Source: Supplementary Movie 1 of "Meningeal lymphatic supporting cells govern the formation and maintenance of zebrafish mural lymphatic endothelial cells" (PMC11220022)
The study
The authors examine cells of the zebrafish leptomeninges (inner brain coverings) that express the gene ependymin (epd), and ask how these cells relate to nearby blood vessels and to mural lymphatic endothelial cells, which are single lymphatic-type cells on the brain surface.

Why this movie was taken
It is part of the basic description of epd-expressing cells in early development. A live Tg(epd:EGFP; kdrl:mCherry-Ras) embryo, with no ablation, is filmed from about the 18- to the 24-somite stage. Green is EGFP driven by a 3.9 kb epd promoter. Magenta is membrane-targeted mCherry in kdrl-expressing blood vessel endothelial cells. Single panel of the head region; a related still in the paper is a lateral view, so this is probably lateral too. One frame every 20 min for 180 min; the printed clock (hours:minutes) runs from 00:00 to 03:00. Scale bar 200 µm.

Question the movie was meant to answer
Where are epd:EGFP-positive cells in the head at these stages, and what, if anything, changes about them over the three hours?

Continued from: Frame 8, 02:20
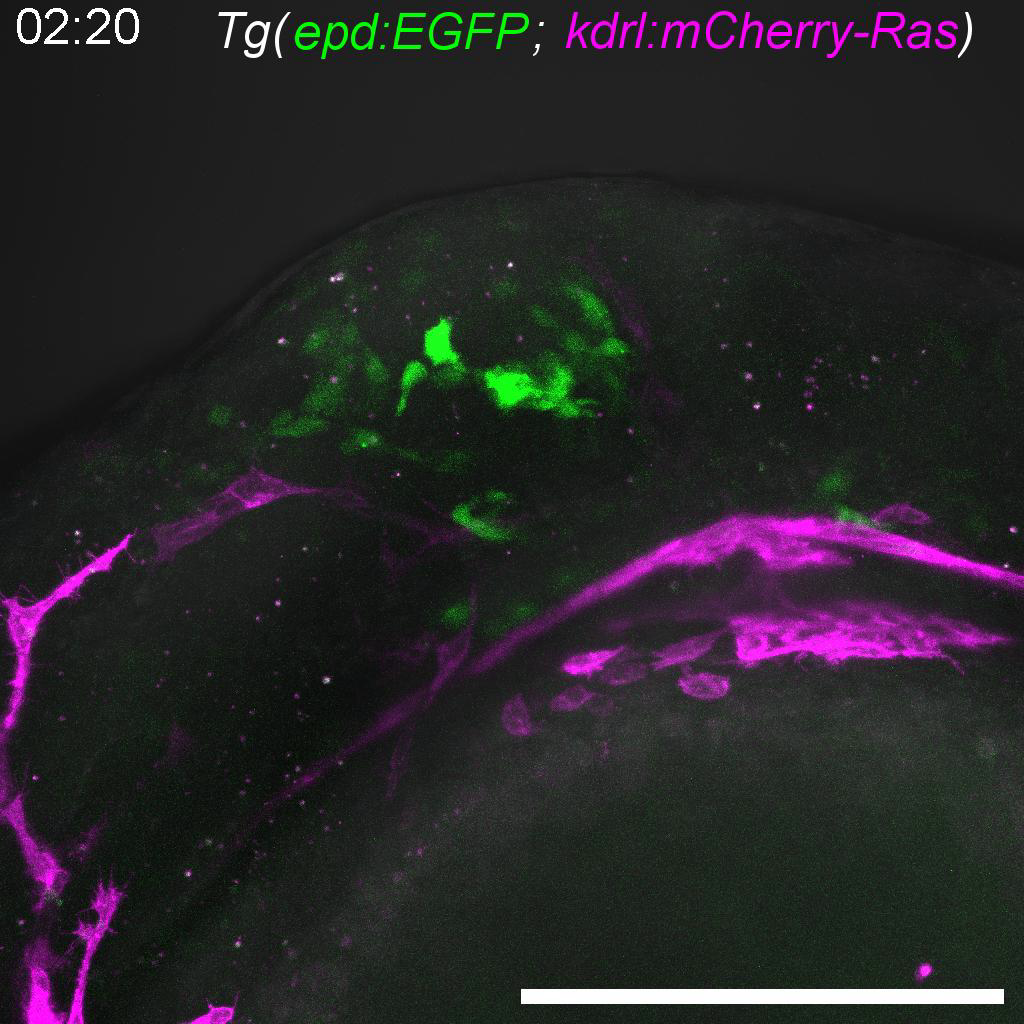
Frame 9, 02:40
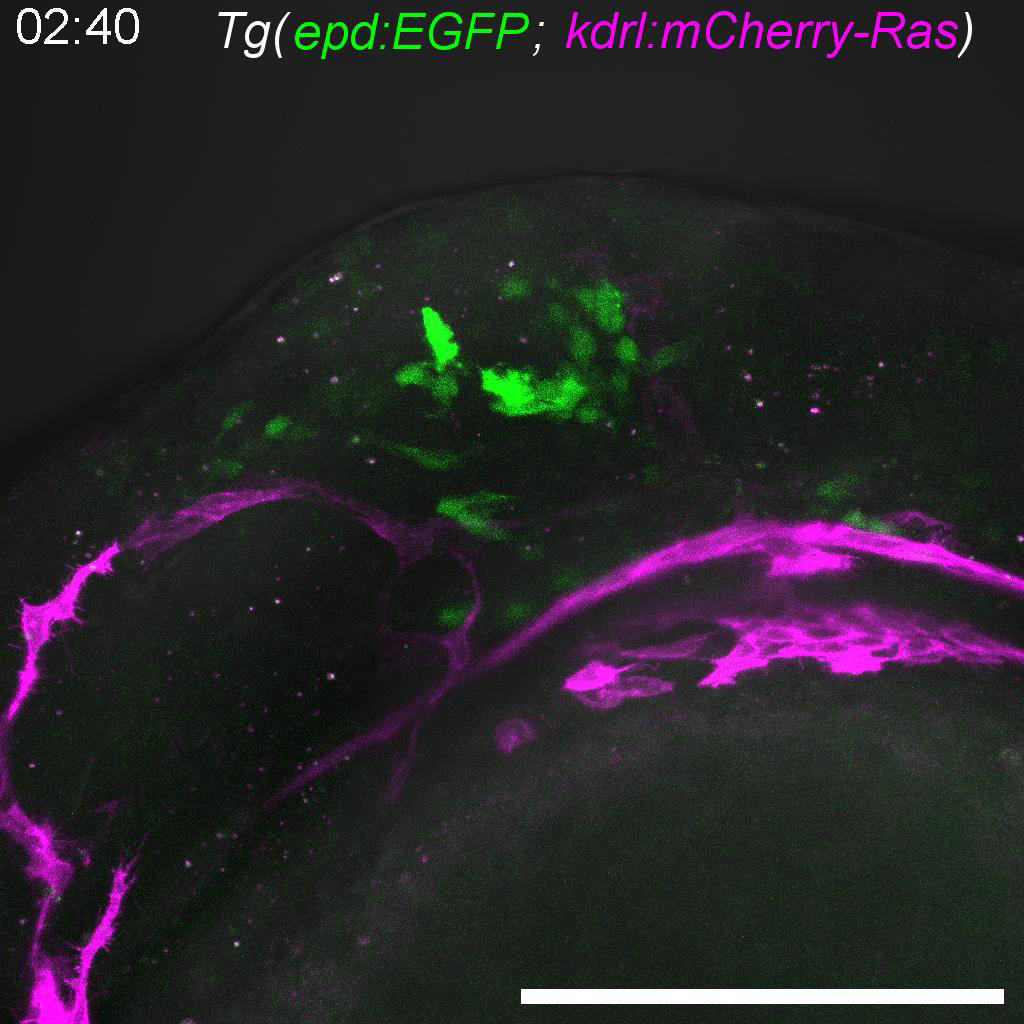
The endothelium is closing into a continuous network around what is probably the eye. The arching neighbour reaches forward by more than 10 µm to meet the head sprout, whose tip hardly advances, and the short branch, extending past the nearly stationary faint epd cell, curves up to meet the arching strand. This is consistent with tip cells joining, though actual fusion is not resolved. In other embryos the primordial midbrain channel, growing up behind the eye, meets the cranial division of the internal carotid artery, growing up in front, at about 21-22 hours (PMC4406013), so these are probably those two vessels.

The epd population shifts its balance. The front cluster loses more than half its EGFP signal while nearby endothelium stays bright, and the dorsal group does not fade. EGFP's stability suggests the front cells moved away or left the focal range, so earlier gains cannot be credited to promoter activation alone.

The epd cells keep reshaping. The forward strong cell stretches dorsally to nearly 30 µm, its thin-tailed neighbour pulls its tail in, and the crescent becomes forked, probably two overlapping cells. The dorsal cells look rounder, so their elongation was transient. The faint strand beside them now looks branched, and one elongated epd cell overlaps it, without proof of contact.

Over the yolk, the endothelial sheet opens into a mesh and advances about 20 µm to where a rounded kdrl-positive cell lay, which may have joined it.

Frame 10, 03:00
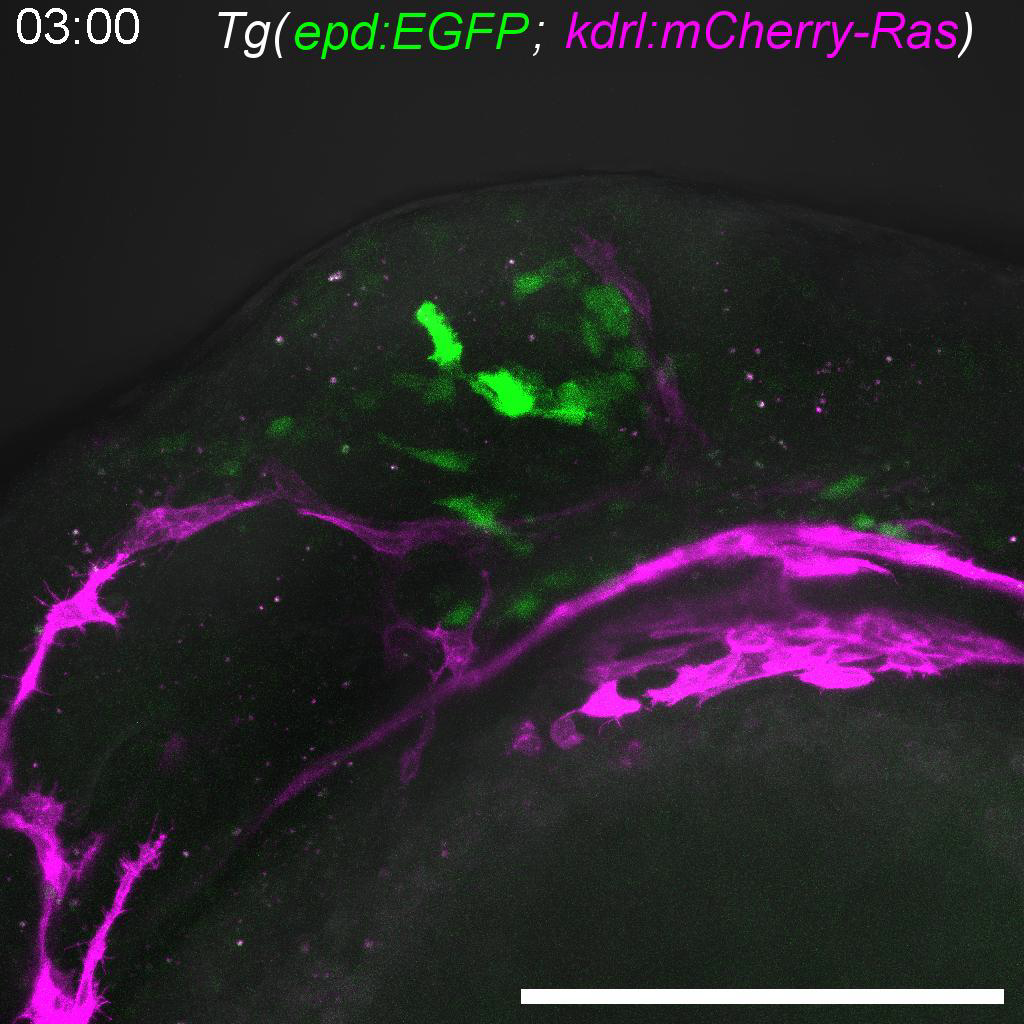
Endothelium is now assembling right beside the dorsal epd cells. The faint strand there has become a thick, nearly continuous cord, and a thin strand runs from near its base toward the arching vessel. Most of the cord lies within about 10 µm of an epd cell in projection, with most epd cells along its forward side and one overlapping it. The epd cells were there before the strand became visible, but a projection cannot prove contact. In other embryos a branch of the primordial midbrain channel grows dorsally to form the anterior cerebral vein (PMC5405983); this may be that vessel or another early dorsal vein.

The epd cells stay motile. The rear strong body compacts, keeping a thin backward process and reaching forward until it nearly meets its neighbour; the forked pair becomes a spindle with a tail. The front cluster keeps fading to a few weak cells, while two epd cells still lie end to end along the main cord.

Endothelial tips keep advancing. The low head sprout grows about 15-20 µm, and the yolk sheet advances about 20 µm, almost reaching the detached cell.

Over three hours, sparse epd cells become a larger, shape-changing population that ends concentrated over the brain dorsal to and behind the probable eye. Expression onset, migration and division could each contribute, but this movie does not separate them.

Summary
Epd-positive cells behave like loose, motile mesenchyme over the brain while endothelial cells build the first head vessels beneath and around them. At 00:00, one strongly expressing, elongated cell lies over the brain, with a dimmer cell beside the endothelial cord and faint patches elsewhere. By 00:40 the strong cell has moved forward, its body following an extended process, and a front cluster has become visible. By 01:40 many more epd cells lie over the brain. The strong structure becomes two compact bodies by 02:00 and clearly separate cells by 02:20, through division or separation of overlapping cells. Its neighbours lengthen, round up and change position without a shared direction. The front cluster is brightest at about 01:20 to 01:40 and mostly lost by 03:00, while the group behind it persists.

Meanwhile, filopodia-bearing endothelial sprouts extend and appear to join around the probable eye by 02:40, as the cranial carotid division and primordial midbrain channel do in other embryos (PMC4406013). A dorsal strand becomes faintly visible beside epd cells at 02:00 and is thick by 03:00. Protrusion and contraction probably drive both populations, but only the endothelium forms cords.

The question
Epd-positive cells lie mainly over the brain, probably the midbrain, dorsal to and behind the probable eye, with a few near the endothelial cord. Over three hours, the visible population grows from one strong cell and faint patches (00:00), to a front cluster (00:40), to a broad group of roughly 20 resolvable cells (01:40 to 02:20). It then stops growing clearly and becomes concentrated toward the rear as front cells fade (02:40 to 03:00). Individual cells also change shape and position. Most do not line endothelium, but there are two exceptions: dorsal cells lie within about 10 µm of most of the new dorsal strand, and two cells lie along the main cord from 02:20.

The movie answers this partly. Location, the net gain in visible cells and motility are clear. Promoter onset, immigration, division and focus cannot be separated in one embryo sampled every 20 minutes, and reporter expression does not establish leptomeningeal identity.

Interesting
Epd cells differ greatly in EGFP brightness from 00:00 to 03:00. The brightest could have switched on earlier, or the transgene could be expressed unevenly. Another epd line, with a 5 kb promoter, is first seen in the head only at about 54-60 hours (PMC12047863), so promoter choice or detection may matter. The difference in brightness is clear, its cause unknown. Endogenous epd in situ hybridization and an independent knock-in reporter would test this.

A dorsal endothelial strand, absent at 01:40, faint at 02:00 and thick by 03:00, forms beside epd cells already present. Epd cells might guide or support it, or both might follow the same tissue boundary. The order of appearance is moderately certain, since the strand could have come into focus; interaction is speculative. Ablating epd cells before 02:00, and conversely imaging epd cells in embryos lacking endothelium, would test dependence in each direction.

Separate, rounded kdrl-positive cells lie near the yolk from 02:00, and a sheet with a spiky front approaches them by 03:00. They may be angioblasts joining the sheet, or early myeloid cells retaining label. Their appearance is clear, their fate uncertain. Photoconversion with faster imaging and a myeloid reporter would distinguish these.

